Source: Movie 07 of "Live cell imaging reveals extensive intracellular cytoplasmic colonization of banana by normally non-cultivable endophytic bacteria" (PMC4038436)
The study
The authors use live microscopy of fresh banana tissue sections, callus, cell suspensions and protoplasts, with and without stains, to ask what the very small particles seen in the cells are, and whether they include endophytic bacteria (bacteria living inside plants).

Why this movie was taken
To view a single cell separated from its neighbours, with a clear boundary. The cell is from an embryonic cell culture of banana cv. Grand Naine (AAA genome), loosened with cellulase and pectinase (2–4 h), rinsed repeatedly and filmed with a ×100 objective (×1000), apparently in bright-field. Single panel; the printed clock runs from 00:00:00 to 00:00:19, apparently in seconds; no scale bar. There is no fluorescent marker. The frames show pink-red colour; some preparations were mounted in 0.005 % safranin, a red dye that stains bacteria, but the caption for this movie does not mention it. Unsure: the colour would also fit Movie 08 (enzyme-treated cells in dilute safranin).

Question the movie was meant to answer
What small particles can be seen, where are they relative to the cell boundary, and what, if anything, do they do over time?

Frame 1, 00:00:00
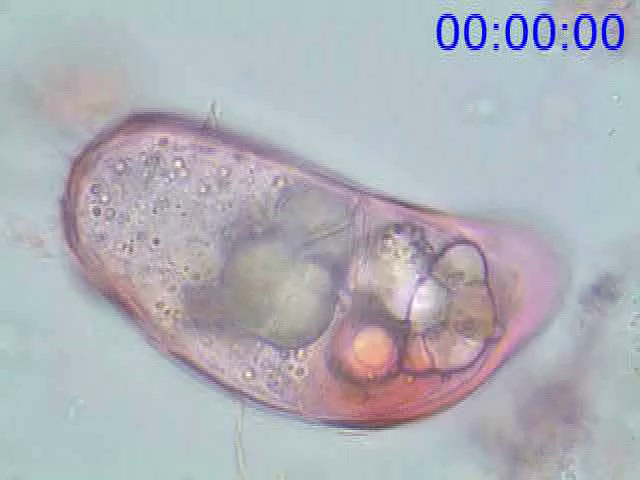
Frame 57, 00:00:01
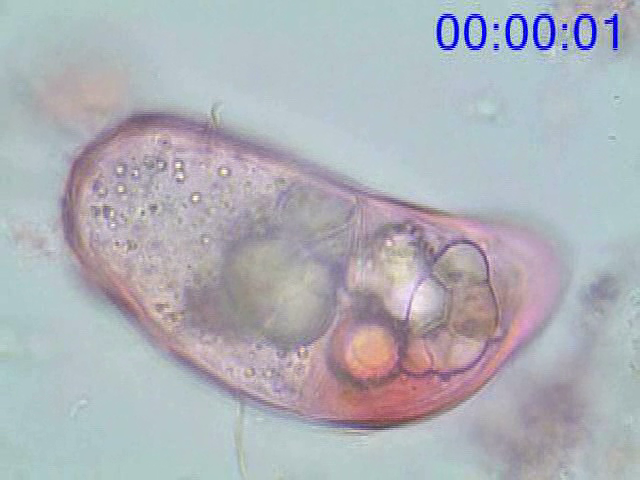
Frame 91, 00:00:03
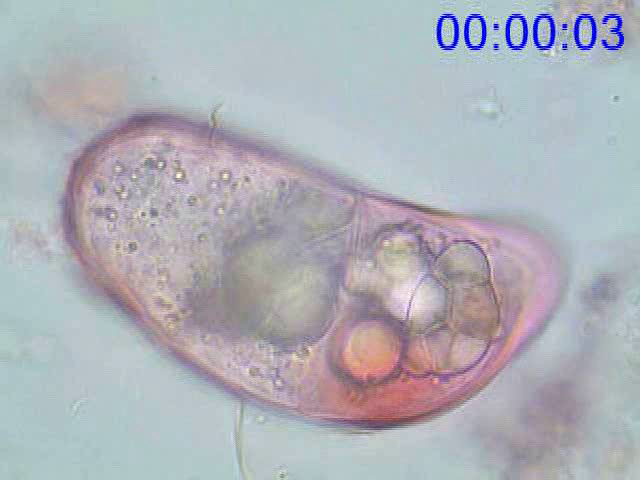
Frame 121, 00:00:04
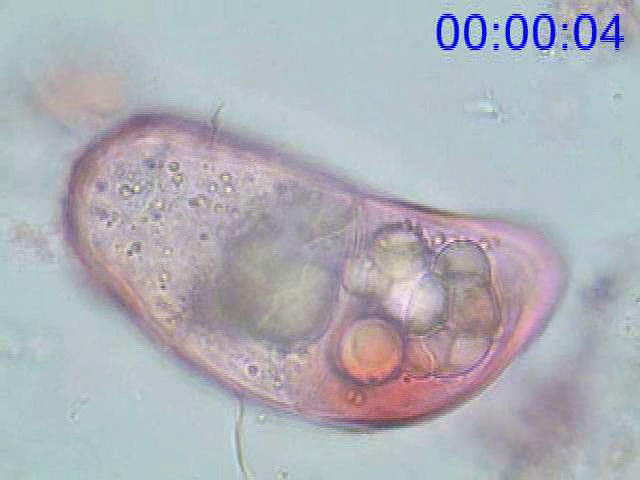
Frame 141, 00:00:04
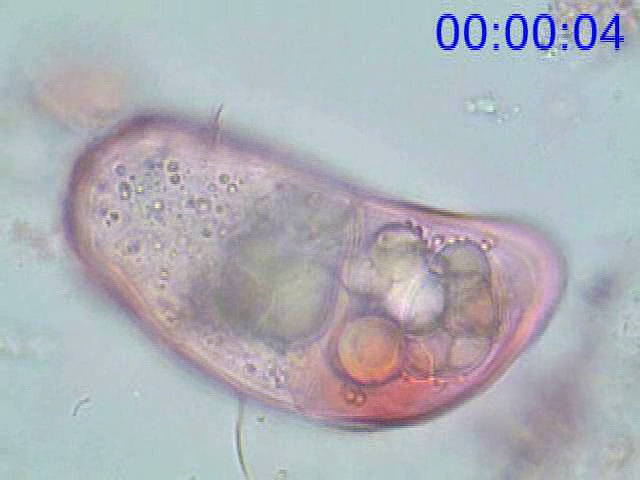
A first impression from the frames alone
Similar-looking small particles diffuse on one side of a partition and are held on the other. Frames: in the particle-rich half the particle pattern is largely different when the same depth is seen again after about 6 s or more. In the coloured half, the ringed pair under the sphere and the beads on the compartment margin return in the same places. The mobility change coincides with the partition and the colour edge. Inference: these may be two joined sister cells in different states, one permeable with coagulated cytoplasm. Alternatively, the held beads may simply be attached to compartment membranes. This makes the pair a natural internal control: particle type may matter less than the medium, so jiggling alone would be a poor test for bacteria.

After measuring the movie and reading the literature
Particles jiggle in one half, beads stay in other
In one two-part banana cell, small particles in one half wander and do not return to the same pattern, while beads in the other half, which mostly rest on large internal bodies, keep their places for 5 seconds or more; whether the cause is attachment, stiffer contents or a different kind of particle was not tested.

The test that would decide the cause, tracking enough free particles on both sides at fixed focus with wall and viability stains, cannot be run on this movie. What follows is one cell in one movie.

The cell has a pale left lumen with small ringed particles around a dull mass, and a pink-red right part packed with large rounded bodies. A line with parallel striations separates them and returns in the same place; whether it is a wall is unknown.

The two parts differ in persistence. In 7 of 7 focus-matched pairs, 5 s or more apart, the right beads match at 0.78-0.87, while the upper-left field matches at 0.07-0.20, with wall and debris as controls. Tracking agrees: upper-left displacement rises nearly in proportion to time, as in a random walk, while right beads stay near the level of static structures over short lags. Kymographs and the motion map show the same.

The claim that mobility changes exactly at the partition is weaker. The left pocket nearest the partition is intermediate. It moves more than the right beads over short lags, but by 30 frames the two are almost equal (5.82 and 5.46 px2), and by another measure it moves less than outside debris. The lower red region on the right tracked much like it. Changing focus adds to all long-lag values, and the watermark contaminates this pocket in the later frames. I therefore keep only upper left versus right.

The cause is open. By eye, the right beads mostly sit on the margins of large bodies. A stuck bead stays put in any medium, so the comparison does not test the fluid on the two sides. I found one right-side speck away from an edge in the image plane. It was quieter than most left specks, but 19 % of those were slower, and it may touch a surface above or below. Attachment is the simplest reading, at about half; a stiffer or dead right compartment and a different particle type remain possible.

The source paper already describes free and vacuole-adhering particles, static and mobile ones, cell-to-cell variation and static fields that move after pressure. Later work by the group says the same of grape and other plants. The remaining addition is a measured contrast inside one object. The paper takes Brownian motion as a possible indicator of bacteria; nothing here shows that these particles are, or are not, bacteria, and the contrast cannot serve as the clean internal control the first reader hoped for.

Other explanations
Probabilities are for the main cause and, with the 50 % above, sum to 100.
1. Different medium or state on the two sides, e.g. condensed or dead right protoplast (25 %). For: colour edge and partition, foam-like bodies, one quiet off-margin speck. Against: n=1, 19 % of left specks slower; mobility is graded within the left half rather than stepping cleanly at the partition.
2. Different particle types, e.g. bacteria on one side and lipid or plastid granules on the other (15 %). For: no stain identifies either. Against: similar ringed look by eye only; sizes were not measured. Linear MSD does not exclude bacteria.
3. Safranin or other treatment slowed the right side (7 %). For: redder side; the paper says strong stain stops motion. Against: dilute safranin keeps motion by their account; staining of this cell is not stated.
4. Focus, drift or watermark artefact (3 % for the main contrast). 7 of 7 pairs, wall and debris controls speak against it; it does affect the lower-left pocket and all long-lag values.

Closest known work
Nearest: PMC4038436, the source (opened): free versus adhering and mobile versus static particles, varying between cells and with disturbance or stain. Left as new: only a measured side-by-side contrast within one two-part cell.
PMC7912260 (opened, keyword passages): grape cells; not all cells in a cluster show active particles, static cells become motile on cover-glass pressure, particles adhere to organelles. Same kind; no two-sided tracking in the passages read.
PMC8967353 (opened, keyword passages): plants grouped by motile and non-motile particles. Same kind, at plant and cell level.
PMC4455319, PMC5155589, PMC4302576: search openings only, not opened; leads, not tests. Searches for Brownian particle motion in dead versus living plant cells found no direct match, but open-access titles and abstracts only.

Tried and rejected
Local-extremum tracking put 2-3 px jumps on static debris and showed little left-right difference (median at 20 frames: left 4.0-4.4, right beads 2.9-3.0, red region 3.4-4.4, debris 2.3-2.5 px). It hopped between ring edges, failed its static control and was replaced by template tracking. The outside hair slid along its length and was dropped as a reference. The motion/contrast ratio does not separate the lower-left pocket from debris. Motion maps of other movies gave no controlled repeat. No diffusion coefficient is claimed: no scale bar, near-duplicate frames, tracker compresses large steps. Checks failed on an import.

